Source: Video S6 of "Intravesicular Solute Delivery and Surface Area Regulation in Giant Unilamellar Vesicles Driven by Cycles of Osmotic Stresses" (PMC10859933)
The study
The authors make cell-free giant unilamellar vesicles (GUVs) from lipids, change the osmolarity of the bath around them, and follow membrane shape and solute movement by spinning-disc confocal fluorescence microscopy.

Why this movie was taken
It is a fluorescence recovery after photobleaching (FRAP) test on a GUV after hypertonic treatment only (100 mM sucrose inside, 140 mM glucose outside). By file order and text this is a single-component GUV, 99 mol % POPC with 1 mol % Rho-DOPE, a red fluorescent lipid marking the membrane. The large ring is the mother GUV; the paper calls the smaller round membranes inside it buds. One bud is bleached with a 561 nm laser for 10 ms, then recorded over up to 3000 frames; the two frames seen do not mark which one. Single panel. The printed clock runs 00:00 to 05:07, probably min:s (format not stated). The scale bar is unlabelled; it is 10 µm in the related figure, unconfirmed here.

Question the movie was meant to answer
Is the membrane of a bud continuous with that of the mother GUV, judged by what happens to its fluorescence after bleaching?

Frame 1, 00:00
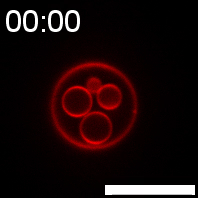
This is a cell-free system: a fluid POPC bilayer enclosing sucrose solution, with Rho-DOPE reporting where the membrane is. Water crosses the bilayer far faster than sugar, so the hypertonic bath draws water out and the vesicle loses volume. Its membrane barely compresses, so the leftover area has to fold somewhere, and the paper's buds are understood as that excess stored inward. A bud made this way should enclose bath solution, and may stay joined to the mother by a neck too narrow to resolve here.

The mother GUV is now round, with no visible slack, and holds three spherical buds in section. A fourth, smaller membrane appears as a filled disc, probably the cap of a bud cut near its top or bottom. The lower bud lies close to the mother membrane, but no neck is visible, and proximity does not prove connection. Every bud still carries Rho-DOPE and none is conspicuously dark, so this is probably before the bleach. The mother's fainter, broader outline may reflect focus rather than less dye.

Bleaching one bud will test continuity: unbleached lipids diffusing through an open neck should restore its fluorescence, whereas a sealed, separate bud should stay dark.

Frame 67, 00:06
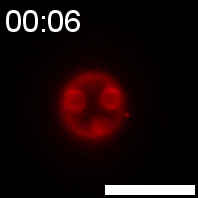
The vesicle system most likely stays in the same state throughout. For the first five seconds or so, the mother GUV keeps its size and the four inner membranes only jostle slightly, as thermal motion would produce. The buds keep their arrangement, which tethering could explain, but so could crowding or resting against the mother membrane.

By 00:06 the mother has not really shrunk: the focal plane has probably moved toward one pole, cutting a smaller circle of her membrane and the caps of the three larger buds. A true loss of this size within about a second would discard roughly 40% of her membrane area, yet no new folds or buds take it up. The small bud's absence fits its lying outside this plane, though bleaching cannot be excluded.

The three larger buds still carry Rho-DOPE, and this view shows no clear bleach. Continuity remains untested.

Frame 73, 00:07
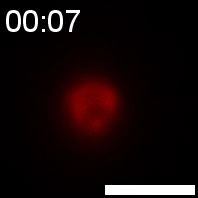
The vesicle system is probably still unchanged: the focal plane has moved further toward the mother's pole and now grazes her membrane. Where the bilayer curves over the pole it lies nearly flat in the optical section, so Rho-DOPE now gives a smaller, blurred disc where a second ago there was a ring around a dark lumen. Dye leaking into the lumen is unlikely to explain this, because Rho-DOPE is anchored in the bilayer. Collapse of the mother is also unlikely, since a further loss of area this fast should leave folds, debris or new buds, and none are visible.

The three larger buds persist only as diffuse brighter patches in roughly their earlier arrangement, which suggests that they lie beyond the focal plane and have neither fused with the mother nor dispersed.

The general dimming and softening fit defocus better than a bleach confined to one bud. No bud can be judged bleached or recovering here, so continuity remains untested.

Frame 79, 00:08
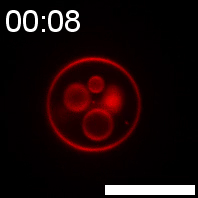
The mother GUV is intact and had not collapsed: the focal plane has swept back from her pole to near her equator, where her bilayer stands almost upright and gives a sharp, wide Rho-DOPE ring. Real regrowth is implausible, since lipid bilayers generally rupture after stretching by only a few percent, and the buds have not been absorbed to supply the area.

Four buds remain. The small upper one, earlier read as a cap, now shows a faint rim and looks like a genuinely small bud; its return favours its having been out of plane at 00:06, not bleached. The right-hand bud appears as a bright filled patch, probably because the section grazes its pole.

In this plane, dark lumen separates every bud from the mother membrane. Any neck must therefore lie at another depth or be too thin to see; the gap does not prove that the buds are sealed off. No bud is clearly bleached, so continuity remains untested.

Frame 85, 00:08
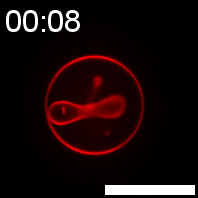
The mother GUV probably holds an elongated, two-lobed bud at a depth the earlier sections missed. Her ring is slightly wider and sharper, so the focal plane has likely moved closer to her equator, and a shift of one to two micrometres could leave the lower bud out of section. Fusion of four spheres into this shape in under a second is less likely, though rapid remodelling or a cut to another recording cannot be excluded.

A fluid bilayer with area to spare can take a dumbbell shape, and here Rho-DOPE outlines both lobes through a wide waist, so lipids should pass freely between them. A small bud trails a faint tail toward that waist, possibly a thin tether. This weakens the earlier reading of wholly separate buds.

The left lobe presses against the mother membrane, but contact is not a neck. The right lobe's dimmer, softer rim fits defocus, so no bleach is evident and continuity with the mother remains untested.

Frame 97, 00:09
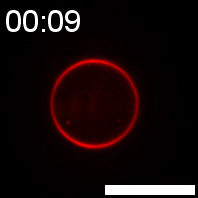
The buds probably remain inside the mother GUV, but the focal plane has now passed beyond them to the far side of her equator. Her Rho-DOPE ring stays closed and bright while narrowing by about a tenth, as a sphere would when sectioned off-centre. Buds flattening back into her membrane would add area, not narrow her, and a bleach aimed at one bud should not erase them all.

As the dumbbell's left lobe blurs into a patch, the small bud's faint tail resolves into a rod with a rounded end near where the waist had been. That corrects the tether reading: the "small bud" is probably one end of a narrow, elongated bud crossing the dumbbell at another depth, with no junction shown.

Only two puncta remain, perhaps tiny vesicles or tubules cut crosswise. The buds thus seem gathered toward one side of the lumen. If they hold glucose bath, they would tend to float in the denser sucrose, but which way is up is unknown. Continuity remains untested.

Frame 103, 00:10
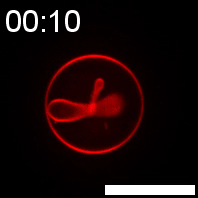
The mother GUV still holds her large inward membrane, and it now looks like a single three-armed compartment. The focal plane has probably returned toward her equator: her ring widens by about a tenth, and the buds absent a second ago reappear in nearly their former arrangement, too fast for regrowth. Starfish-like vesicles are known where a fluid bilayer has much area for its enclosed volume.

The club-shaped arm now meets the dumbbell's waist at a bright spot, so the earlier reading of a bud crossing at another depth is weakened. Rho-DOPE need not be enriched there: converging membranes put more bilayer into the optical section, although simple overlap would too. The right lobe looks filled because the plane grazes its surface.

The left lobe touches the mother, still without a resolved neck. No bleach is evident. If the arms are joined, unbleached arms could refill a bleached one within seconds, so recovery alone would not prove continuity with the mother.

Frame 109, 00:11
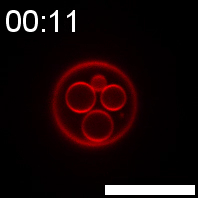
The mother GUV holds more inward membrane than any one depth reveals, and the focal plane has now returned close to its starting level. Her ring narrows by about a seventh and softens, while four round buds reappear in their original arrangement. As the plane moved, the blurred arms and the left and lower spheres were faintly visible together, so those spheres are not reshaped arms.

That limits the starfish reading at 00:10: the left and lower spheres lie at another depth from the three-armed compartment. The right and small spheres sit over the right lobe and club tip, and could be stacked buds or upper parts of those arms.

The spheres' area alone is roughly 30% of the mother's. Ideal shrinkage from 100 to 140 mM would free about 25% at most, so she probably had spare membrane or internal vesicles beforehand.

The lower bud's rim is slightly dimmer, but focus could explain this. With Rho-DOPE still in all four, no bleach is evident and continuity remains untested.

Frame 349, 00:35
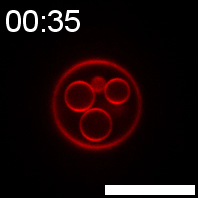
The buds are moving independently inside a mother GUV whose size is stable, as expected when thermal motion jostles them at osmotic balance. The right-hand bud changes depth on its own: by 00:15 the section grazes its pole and it looks filled, while the left and lower buds stay as sharp rings. It is a ring again by 00:27 and ends about 1 µm nearer the mother membrane, if the bar is 10 µm. A free sphere this size in water could wander a few micrometres in this time, so crowding or tethering may restrain it.

At 00:15 and 00:19 this bud carried a short Rho-DOPE tail, and between those times a punctum hovered just beyond the same spot. This could be a membrane tubule passing in and out of the section, or a small vesicle brushing past; its far end never visibly joins the mother. The buds touch without fusing.

The mother's ring widened by about 6% early and then held, which fits a section nearer her equator. Just before 00:35 she and all her buds shift together by about 0.4 µm within half a second, too abrupt for diffusion and probably a jolt of the bath or stage. No bud is clearly bleached, so continuity remains untested.

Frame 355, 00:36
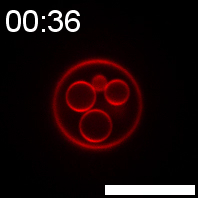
The mother GUV and her buds remain at osmotic balance, with her ring keeping its size and the buds merely jostling. The left, right and lower buds each shift by only 0.1 to 0.2 µm (if the bar is 10 µm) and in different directions, as thermal motion would produce, not flow or drift of the whole vesicle. The small bud moves slightly more and its edge sharpens, so it is probably changing depth; it now abuts the right bud without fusing.

The right bud's lumen looks a little brighter and its rim softer, which fits a section nearer its pole. A faint Rho-DOPE haze beside it persists, probably out-of-focus membrane, but shows no neck.

The lower bud's rim dims slightly, mostly on its sides. Sides are also weaker on the mother and other buds, probably because polarised light excites Rho-DOPE unequally around a ring, so this is not convincing bleaching. Continuity remains untested.

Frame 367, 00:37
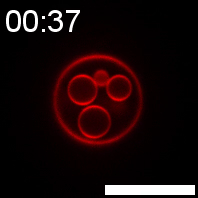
The mother GUV keeps her size, but she is carried about half a micrometre sideways (if the bar is 10 µm), mostly in the second half of the interval, and takes all four buds with her. This roughly reverses the jolt she took just before 00:35, so a nudge of the bath or stage is more likely than motion of her own; no neighbouring vesicle is in view to tell these apart.

Inside her, the buds shift only 0.2 to 0.3 µm. The left bud edges away from the lower one, opening a thin gap with no visible membrane strand, so their near-contact had neither fused nor firmly stuck them. The small bud stays between the left and right buds. These movements partly resemble a slight turn of the cluster, but independent jostling fits too.

The haze below the right bud travels with the vesicle, supporting out-of-focus membrane inside her. Rho-DOPE persists in every bud, with no clear bleach, so continuity remains untested.

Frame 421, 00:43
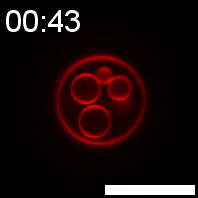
The buds go on jostling inside a mother GUV whose size is steady, so the system still looks osmotically balanced. She shifts another third of a micrometre (if the bar is 10 µm), roughly at right angles to her last move and mostly in the first second, then wobbles. The left bud follows, but the lower and right buds lag by 0.2 to 0.3 µm, so they are not rigidly fixed to her. The left and right buds draw closer while the small bud moves outward from between them; mutual crowding could do this, as could independent diffusion. The small bud's rim sharpens and softens again as its depth changes.

A faint Rho-DOPE punctum flickers between the right bud and the mother until about 00:41, near the same spot. A free particle this small should wander off within seconds, so it may be tethered or part of a tubule, but no bridge is seen. Another punctum, outside the mother, comes up against her membrane, perhaps a tiny vesicle, without visible fusion.

No bud is conspicuously dimmed, so continuity remains untested.

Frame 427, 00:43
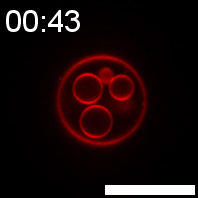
The four buds move together in less than a second, while the mother GUV keeps her size. They shift 0.15 to 0.2 µm in one direction (if the bar is 10 µm), but her outline moves less than 0.1 µm. The lower and right buds thus recover part of their earlier lag. Buds this crowded drag one another through the sucrose between them, so shared motion can arise without any membrane links; a slight turn of the contents or weak tethers would also fit.

The right bud's Rho-DOPE rim sharpens as the small bud's fades into a soft disc, which suggests opposite changes in depth, perhaps a slight tilt of the cluster. The small bud's disc stays bright, so this is not convincing bleaching.

The outer punctum slides about 0.4 µm along the mother membrane without merging, perhaps loosely adhered. Faint puncta near her inner side show no connection to a bud. Continuity remains untested.

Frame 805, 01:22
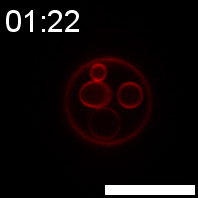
The continuity test has begun: between 00:43 and 00:44, within half a second, the bleach strips nearly all Rho-DOPE from the lower bud and cuts the vesicle's total signal by half. The mother's membrane beside that bud keeps about a fifth of its signal, her opposite side about three quarters. Her dark side refills over the next 10 to 20 seconds, direct evidence that her lipids flow. The lower bud refills far more slowly, from barely visible at 00:51 to about a quarter of its earlier rim signal by 01:22, as a narrow neck would allow. The left and right buds lose only 30 to 40%.

The pulse also disturbs the membranes. The mother's section is narrower, blurred and slightly uneven for a few seconds, probably a depth jolt plus slack. At once a membrane tubule arcs from the right bud toward the small bud, just under her membrane, and the left bud turns oval. Light can oxidise lipids and enlarge membrane area, as shown with a photosensitiser (PMC8323123); here that is a guess.

Focal sweeps from 00:59 to 01:14 show a two-lobed deep compartment keeping only about a quarter of its signal, clearly darker than the mother, so the beam probably crossed it too. Near her far pole lie a short chain of tiny vesicles and a tubule projecting outward.

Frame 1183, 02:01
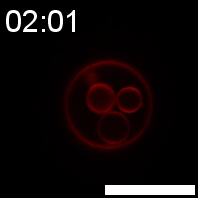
The bleached lower bud is regaining Rho-DOPE slowly and steadily, from about a quarter of its pre-bleach rim signal at 01:22 to a little over a third by 02:01. Focus shifts do not explain this, because its rim stays sharp and its size constant for most of the interval. Intact dye is probably arriving from connected membrane. The mother's own dark side filled in seconds, so something throttles the supply, and a narrow neck or thin tubule would do so. Exchange with the touching left bud remains possible, so continuity is favoured, not proven.

From 01:43 a thin membrane tubule rises from the right bud, and from about 01:49 to 01:57 it reaches the mother membrane, so the earlier reading of a tubule joining the small and right buds looks incomplete. It is the clearest tether yet. The right bud stays brighter than the mother, so any lipid exchange there must be slow, but the bud is still losing signal. By 02:01 the tubule is no longer visible, probably out of plane.

The left bud's long axis turns, then its section rounds as the cluster shifts: probably a floppy, elongated bud tilting, with its slack area kept. The mother's size holds.

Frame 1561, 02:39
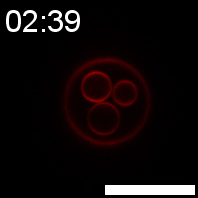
The bleached lower bud is still gaining Rho-DOPE, more slowly: its rim goes from a little over a third to about 40% of its pre-bleach signal. Its sharp rim now looks about as bright as the mother's softer ring, as expected if lipids are equilibrating with her through a narrow neck. The left bud touches or nearly touches the lower one for much of the interval yet holds its own signal, so it is a less likely dye source. No neck is seen, so continuity is favoured, not proven.

The right bud keeps dimming while in focus, to about 46% of its pre-bleach signal from about 70% just after the bleach, whereas the left bud stays near 57%. Imaging light alone should dim both alike, so the right bud is probably trading lipids with the more bleached mother. It shows a short membrane tubule reaching almost to her at 02:20, with hints of a stub at the same site at 02:14 and 02:33, a possible route.

The left and lower buds shift about 1.5 µm (if the bar is 10 µm), the right bud less, perhaps restrained by its tether. The left bud now stays round and sharp, weakening the earlier floppy-bud reading, though an end-on view remains possible. The small bud fades from view, probably by leaving the focal plane.

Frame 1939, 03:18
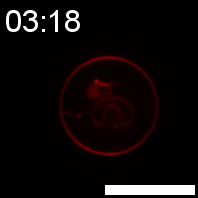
The bleached lower bud has reached the mother's level. Cut near her equator at 02:53 to 03:00, her sharp ring holds about 42% of its pre-bleach signal; the bud holds about 40%. Her upright equatorial membrane was also brighter than the bud before the bleach, so looking brighter now does not show a shortfall. Stalling at her level is what mixing through a narrow neck predicts, so continuity is strengthened, though no neck is resolved.

The deep compartment is an internal control. It was also bleached and is now down to about a fifth, so it probably does not exchange with the mother, and the dye does not simply switch back on by itself. It is too dark to have refilled the bud. It has changed from its earlier dumbbell: one depth cuts a kidney at 02:53 and 02:59, the next an oval at 02:54, and 03:18 shows a double-outlined cup. Together these fit one stomatocyte cut at several levels.

A small round bud, probably the missing one, carries a beaded tubule at 02:53 and 02:59 that arcs toward the right bud. At 03:18 another tubule appears to arise from the mother into her lumen. A third projects outward near her far pole at about 03:15. The right bud's stub again reaches toward her at 02:46. The three large buds persist.

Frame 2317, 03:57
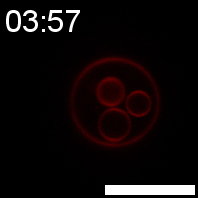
The bleached lower bud has stopped gaining Rho-DOPE: between 03:25 and 03:57, at a nearly constant depth, its rim holds at about 40% of its pre-bleach signal, the fraction the mother kept. A bud sealed off after the bleach should have stayed dark, while a joined one should stop at her level, as this one does. The left bud touches or nearly touches it while remaining brighter, so contact alone is not mixing their lipids quickly.

The right bud has also levelled off, at about 43%, having started far brighter than the mother. Buds that began above and below her have thus converged on her level, which favours slow lipid exchange with her for both.

From 03:24 to 03:27 the right bud carries two projections at once, one of them a beaded tubule reaching the mother membrane. This strengthens the case for a tether, but an open neck is not resolved. At 03:51 a stub points from the bud's other side, so it has probably rotated.

The three spheres reappear unchanged after the focal shift and jostle by under 1 µm (if the bar is 10 µm), so crowding or tethers still hold them together. Continuity is favoured, unproven.

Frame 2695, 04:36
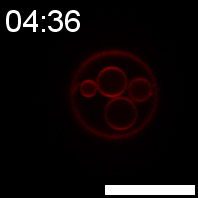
The small bud returns to the focal plane, supporting the earlier reading that it had drifted out of depth: it is a haze beside the left bud at 04:10, a filled disc by 04:16 and a ring from 04:23. It now lies on the left bud's other side, assuming it is the same bud. A Rho-DOPE bead sits on the left bud from 04:04, then spans the gap between the two at 04:23 and 04:29, before they touch at 04:36. This could be a beaded tubule linking them, although a trapped particle would look similar.

The bleached lower bud holds steady at about 41% of its pre-bleach rim signal, still dimmer than the left bud despite lasting near-contact, again arguing against rapid lipid exchange between them. The right bud, while in focus, sits at the same fraction, as expected if both have already mixed with the mother; her ring is too defocused here to compare directly.

The right bud again carries a punctum facing the mother at 04:36, consistent with its tether, but no neck is resolved. She keeps her size as the buds jostle, so continuity remains favoured, unproven.

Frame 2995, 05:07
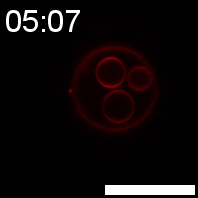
The small bud leaves the focal plane again, and it has probably drifted in depth, not fused: it fills in by 04:46, becomes a haze by 04:51 and is gone by 05:07, while the left bud does not grow as fusion would require. A Rho-DOPE bead sits between them at 04:51, keeping a tubule or trapped particle possible. The left and lower buds touch until 05:02, then separate by about 0.2 µm (if the bar is 10 µm) with no visible strand, so their contact was reversible.

Puncta change position along the mother's outer edge, probably tiny vesicles loosely adhered to her; some near the right bud could instead be tubule ends. The right bud has drifted in depth, so its softer rim is not further dye loss.

At the end, the bleached lower bud still holds about 41% of its pre-bleach rim signal, the level the mother kept, and stays dimmer than the left bud. Its slow recovery to that plateau suits a narrow neck drawing on her partly bleached pool, but no open neck was ever resolved. Continuity is well supported, not proven.

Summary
Hypertonic glucose draws water out of a POPC vesicle; membrane area left over as volume falls can be stored as inward buds. At 00:00 that remodelling was already over: a round mother GUV held three large buds and a small one. Focal sweeps around 00:06–00:11 made her seem to shrink and regrow, but also revealed deeper, three-armed membrane. Until 00:43 her size held while the buds jostled without fusing, which suggests osmotic balance.

Between 00:43 and 00:44 the bleach took nearly all the lower bud's Rho-DOPE signal and most of that in the mother membrane beside it. Her dark side refilled within 10 to 20 seconds. The bud refilled far more slowly: about a quarter of its pre-bleach rim signal by 01:22, a little over a third by 02:01 and about 40% by 02:39, where it stayed. The pulse also left membrane slack: a tubule from the right bud appeared at once, the left bud turned oval for about a minute, and further tubules came and went. The three large buds persisted to 05:07.

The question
Mostly yes for the bleached bud. It recovered to about 40% of its own starting signal, and the mother, cut at her equator at 02:53–03:00, had kept about 42% of hers. A bud joined to her by a narrow neck should refill slowly and stop at her level. The left bud stayed brighter despite repeated contact, making it a less likely source. The deep compartment was also bleached but never refilled, which argues against dye switching back on by itself, and it was too dark to be the supply.

Proof is lacking. No open neck was resolved, the mother could be compared fairly only during focal sweeps, and one bud cannot speak for the others.

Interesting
The right bud shows a tubule reaching the mother around 01:54 and 03:25. Its signal fell from about 70% of its start just after the bleach to about 43%, her level, while the left bud still kept about 54% at 03:10. It may trade lipids with her slowly through that tubule. Confidence is moderate, because the tubule is seen only at times. Bleaching this bud alone, with fast z-stacks, would test it.

The deep compartment appears three-armed at 00:10, two-lobed at 01:00–01:14, and kidney- or cup-shaped at 02:53–03:18. The last views fit one stomatocyte cut at several depths, perhaps relaxed with help from light-induced lipid oxidation. Confidence is low because depth and tilt changed. Time-lapse 3D imaging with and without bleaching would separate these causes.

The four spherical buds alone hold roughly 30% of the mother's area, more than the 25% or so that ideal shrinkage should free. She may have begun with spare membrane or internal vesicles. Confidence is moderate. Imaging the same GUV through the shock, with a soluble dye in the bath, would show which compartments formed by inward budding.

